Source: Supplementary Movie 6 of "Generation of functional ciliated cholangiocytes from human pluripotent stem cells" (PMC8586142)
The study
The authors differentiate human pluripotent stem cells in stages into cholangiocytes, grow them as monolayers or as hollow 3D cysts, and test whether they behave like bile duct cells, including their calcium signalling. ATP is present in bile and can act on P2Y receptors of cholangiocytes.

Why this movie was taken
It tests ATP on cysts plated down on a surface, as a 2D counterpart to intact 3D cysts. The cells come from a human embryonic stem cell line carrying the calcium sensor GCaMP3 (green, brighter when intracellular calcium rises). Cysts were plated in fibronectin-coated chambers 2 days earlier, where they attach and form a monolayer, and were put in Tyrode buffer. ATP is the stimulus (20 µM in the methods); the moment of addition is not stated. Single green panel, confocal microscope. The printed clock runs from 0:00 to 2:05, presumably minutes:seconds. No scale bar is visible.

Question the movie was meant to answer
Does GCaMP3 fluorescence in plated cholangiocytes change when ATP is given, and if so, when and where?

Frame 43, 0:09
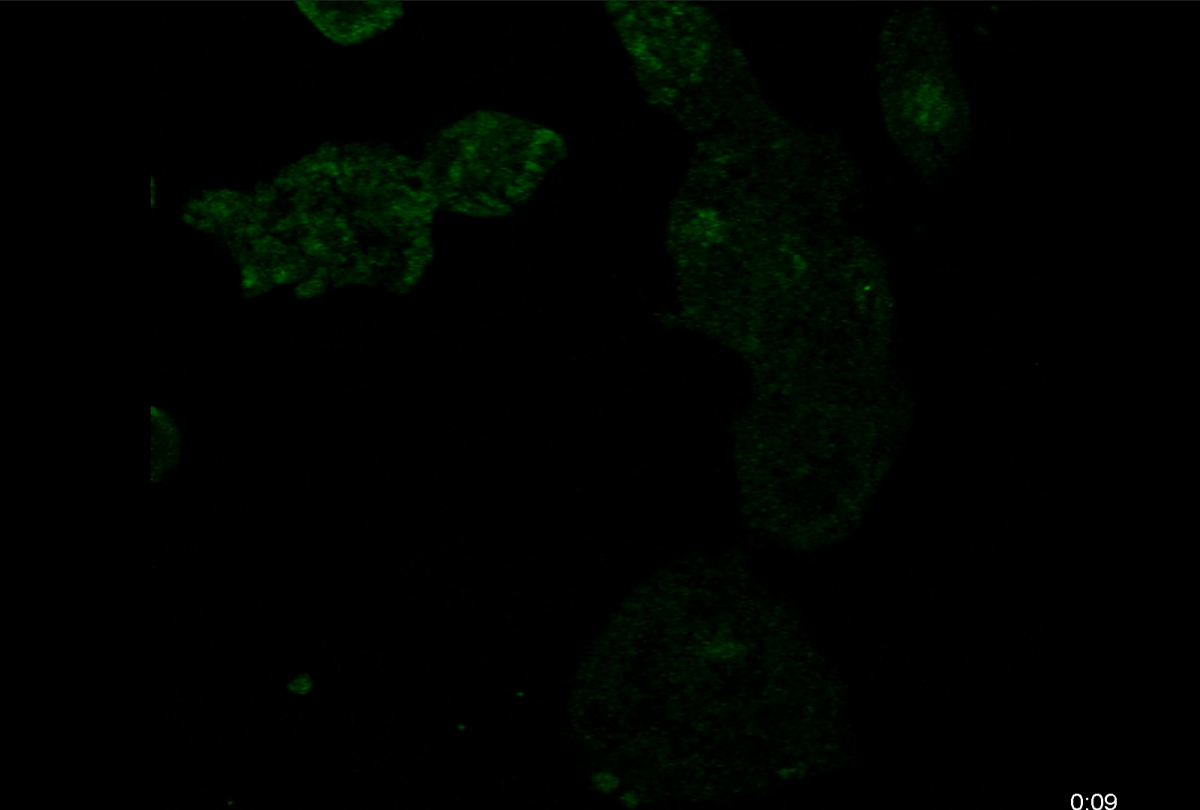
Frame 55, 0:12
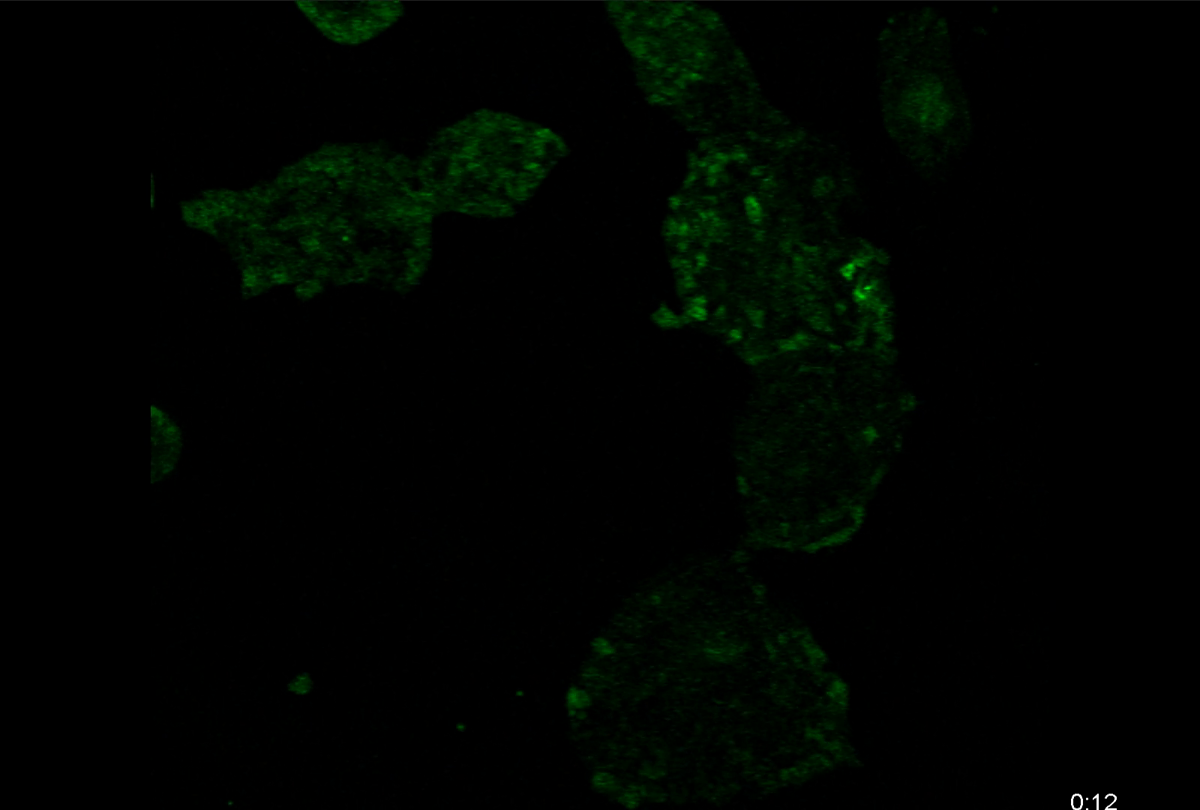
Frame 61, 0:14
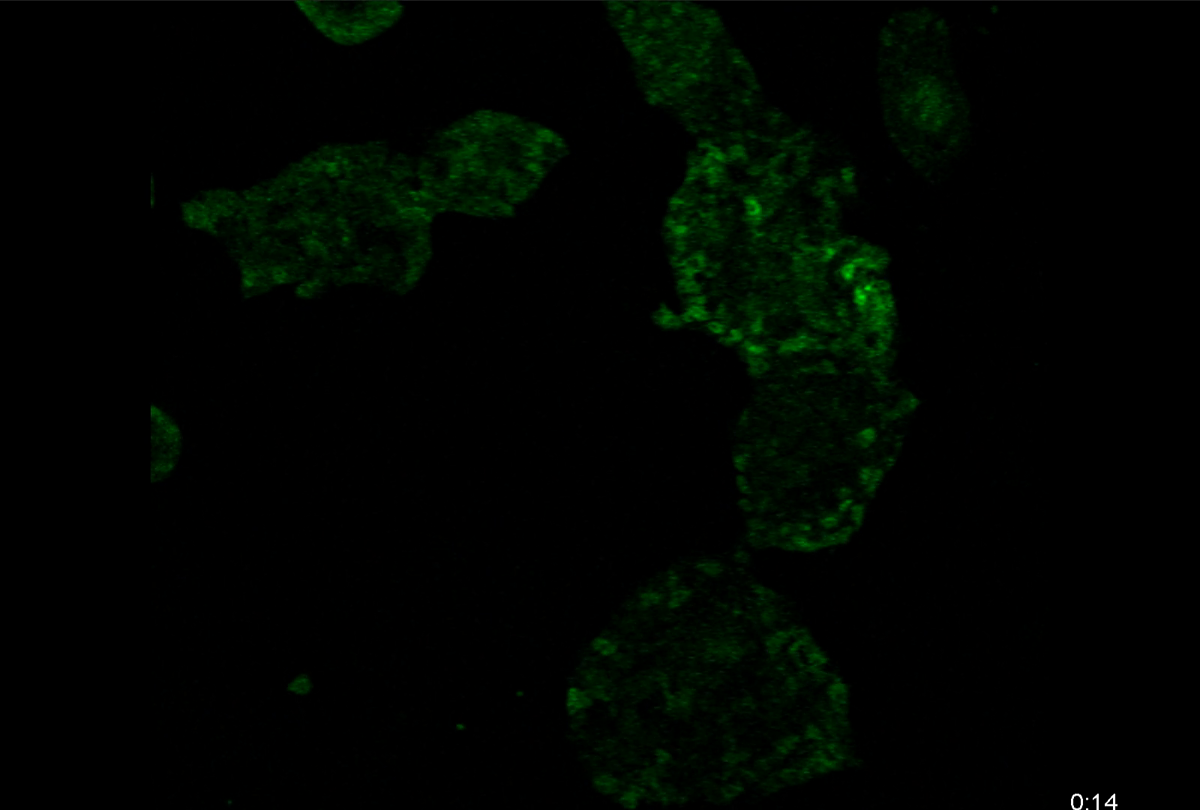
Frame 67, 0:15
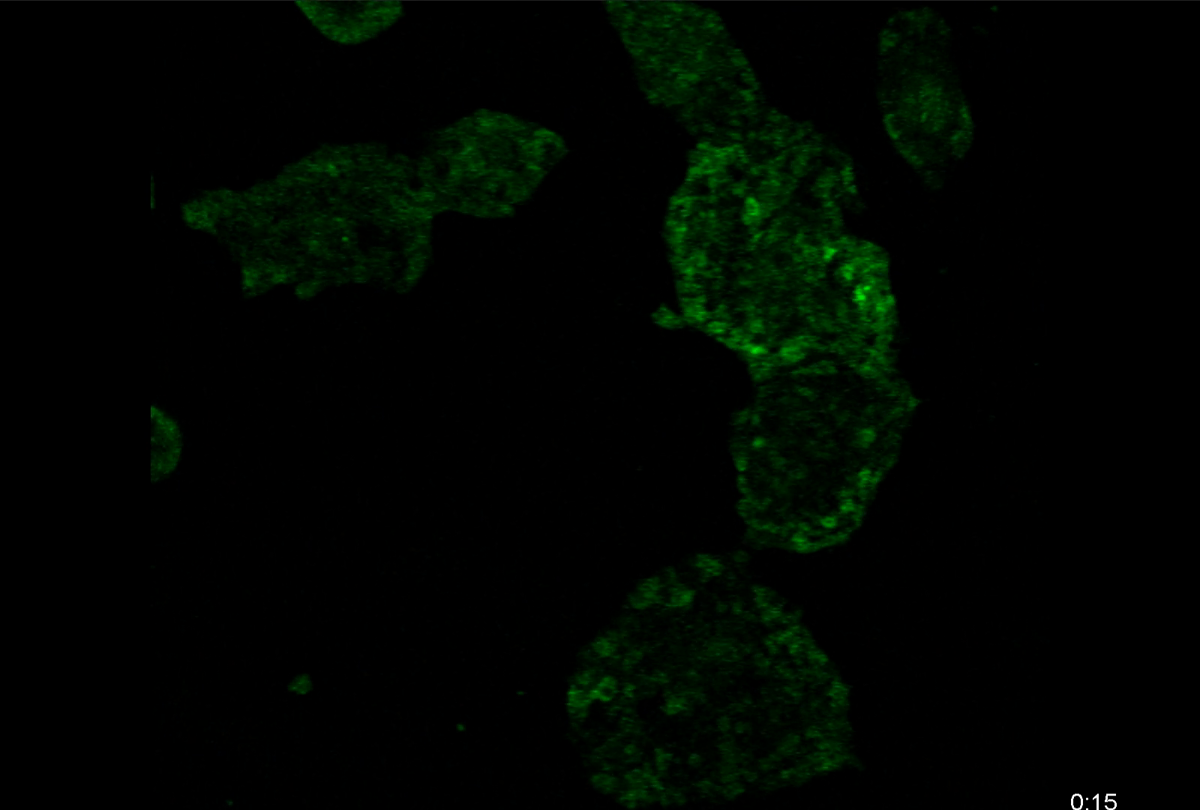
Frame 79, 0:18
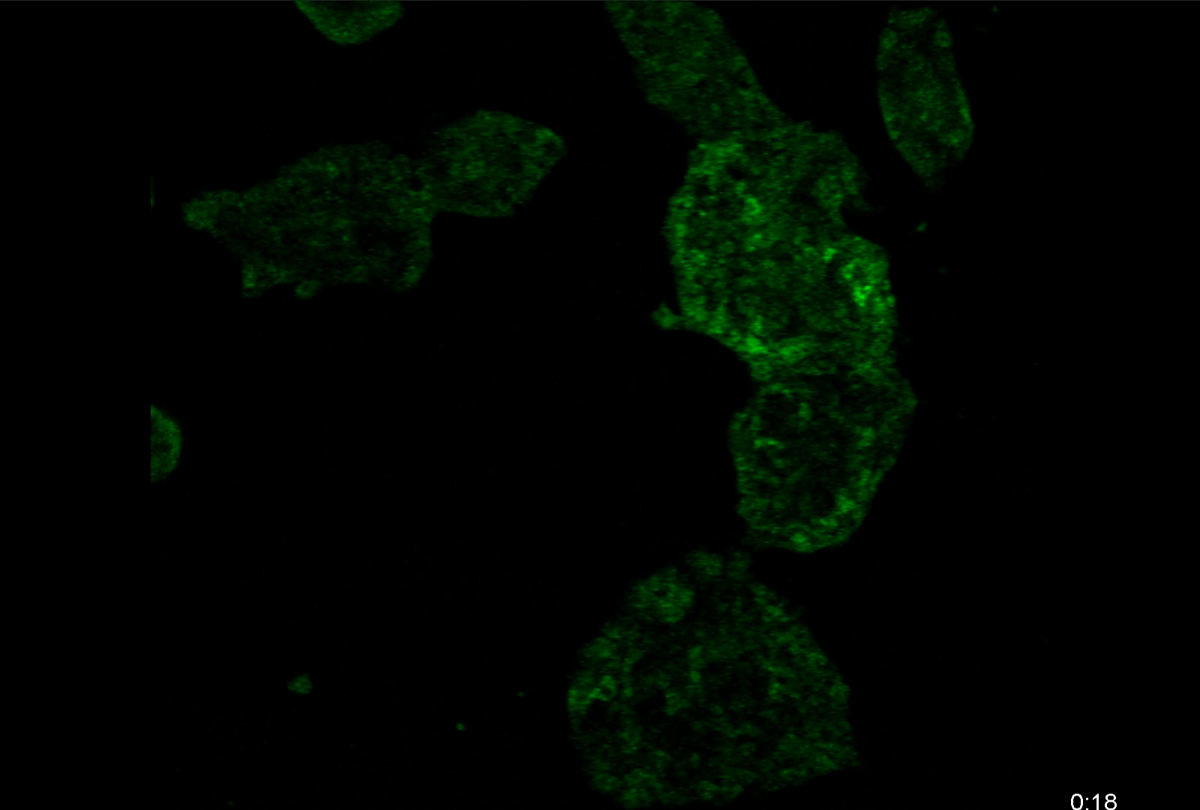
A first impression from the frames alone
Discrete rim sites created by the response outlast the cell's recovery. Seen: at rest the large cell has no bright rim spots. During the rise, spots appear around the rim. When its average signal is back at rest near 1:15, several spots remain at fixed positions to 2:05. Inference: these could be lasting calcium microdomains (store-operated entry sites, clustered IP3 receptors) or ER, membrane or sensor gathered at the edge during the response. An ATP-induced restructuring of the margin that outlasts the global signal is not explained by the background.

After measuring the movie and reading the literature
Some colony-edge cells stay lit after ATP
The 'large cell' is really a colony about 0.2 mm wide with many cells, and the nine cell-sized bright spots that outlast its average ATP response, eight of them near the edge, are best read as single cells that recover slowly, not new structures at one cell's margin.

Two limits come first. There is no calcium-insensitive channel and no marker of cell borders, so neither the calcium nature of the lasting light nor cell identity is proven. My test for a dark nucleus was passed by only 2 of 8 spots, one marginally.

The bright spots themselves are real, but the first reader mistook a colony for a cell. The object is a plated cyst, which the paper says forms a monolayer. Supplementary Fig. 14c outlines it as one region with a 100 µm bar, from which I calculate a width of about 210 µm. At plateau it is packed with ring-like units. Eight measured spots are about 7.5-14 µm across, the size of cells.

No rim spot is detected at rest; several appear at onset and remain at the end. Nine lasting sites end at 12-33 grey levels after resting at 4-9, whereas the colony mean is back at rest by about 1:23. Rim patterns at onset and end match better than under any rotation (0.64 against 0.30), although a weak match with rest exists (0.35). Drift is under 2 pixels and debris is steady. The sites are not permanent: 9 of 9 fade after 1:15.

Eight of nine lie within 25 pixels of the edge, where 34% of the area is (p=0.0012), but only three of nine lie within 15 pixels. Other islands disagree: an adjoining lobe has 10 of 10 at the rim, the upper central island 13 of 43 (no excess), the upper-left island no lasting site. Edge preference holds in 2 of 4 regions and should not be generalised.

A flow-stimulated colony keeps some bright rim sites before nearly all fade. ATP-treated 3D cysts show lasting and re-firing sectors. Non-ciliated cells under flow do not respond. The TUDCA movie never clearly settles.

The best explanation is that single cells recover at different speeds, and some near the edge are slow. The cause is untested. Restructuring of one cell's margin is not supported.

The paper plots only the whole-colony trace, which returns to baseline. The nearest published result is in scratched breast cancer monolayers, where wound-edge cells stay raised for up to 50 minutes while neighbours recover; urothelial monolayers show similar edge plateaus and mixed responses to bath ATP. What is left is the unwounded cholangiocyte edge: a new case of a known kind. A colony mean at rest does not show that every cell has recovered.

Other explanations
1. Subcellular microdomains at the margin of one giant cell (store-operated entry, clustered IP3 receptors). For: discrete, fixed sites; no central dip in 6 of 8. Against: the object is a ~210 µm plated cyst and the sites are cell-sized. About 0.02. A weaker form, bright parts within single edge cells, is not excluded: about 0.1.
2. Sensor, ER or membrane gathered at the edge by ATP. For: no insensitive channel. Against: spots rise within seconds like other units and 9 of 9 later fade. About 0.05.
3. Edge thickening, rounding or focus change. For: edge cells may be thicker. Against: drift 1.7 px or less, steady debris, no spots at rest. About 0.05.
4. Damaged edge cells that cannot clear calcium. For: few, long-lived. Against: dim at rest, still fading. A possible cause inside the best explanation, about 0.15, untested.
5. Higher sensor expression alone. Against: site rest levels 4-9 straddle the colony mean 7.2, and expression does not slow recovery. About 0.05.
6. Repeated firing. For: one site re-rose at about 2:00; movie 4 sectors re-fire. Against: the strongest sites decay smoothly. A minority.
The classes overlap, so these figures do not sum to 1.

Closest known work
Nearest: PMC5982755 (opened, passages): scratched MCF-7 breast cancer monolayers. Wound-edge cells stay raised up to 50 minutes while neighbours recover within seconds; persistence needs extracellular calcium; spread needs ATP and P2Y2. Same: edge cells stay raised after others recover. Differs: fresh scratch, cancer cells, dye; edge persistence is not from bath ATP.
PMC4387530 (opened, passages): human urothelial monolayers. Bath ATP gives mixed cells (33% peak-plateau, 47% spiking, 21% slow or absent); after scratching, cells within about 80-100 µm have larger, longer plateaus. Same: whole-cell heterogeneity and edge plateau. Differs: urothelium, edge result from wounding.
PMC6834637 (opened, passages): mouse urothelial cells, sustained calcium while ATP is present; no edge analysis in the passages.
PMC6321159 (opened, passages): review; ATP acts through P2Y and IP3 receptors in cholangiocytes.
PMC9223625 (opened, passages): untargeted GCaMP3 is mainly cytosolic.
Left as new: only that an unwounded, settled cholangiocyte colony edge shows this after bath ATP, in one colony plus one adjoining lobe.

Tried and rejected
Drift, focus, bleaching, repeated frames, saturation: none explains the spots.
Dark nuclear cores as general proof: rejected, 2 of 8 pass the enclosed-dip test, one marginally.
Edge rule for all islands: rejected, 2 of 4 regions. In the first depth map the upper-left rim ended below rest (0.47) and the joined central mask was raised at all depths, 1.18-1.31.
Strictly rim-bound sites: rejected, one of 9 is 60 px in, and the excess vanishes in a 15 px band (3 of 9).
Residual >25% of peak by unit: 2 of 4 at the rim, no support.
Masks: the first colony mask had notches, the second cut off one site, the third is used. Movie 8's ragged mask was replaced.

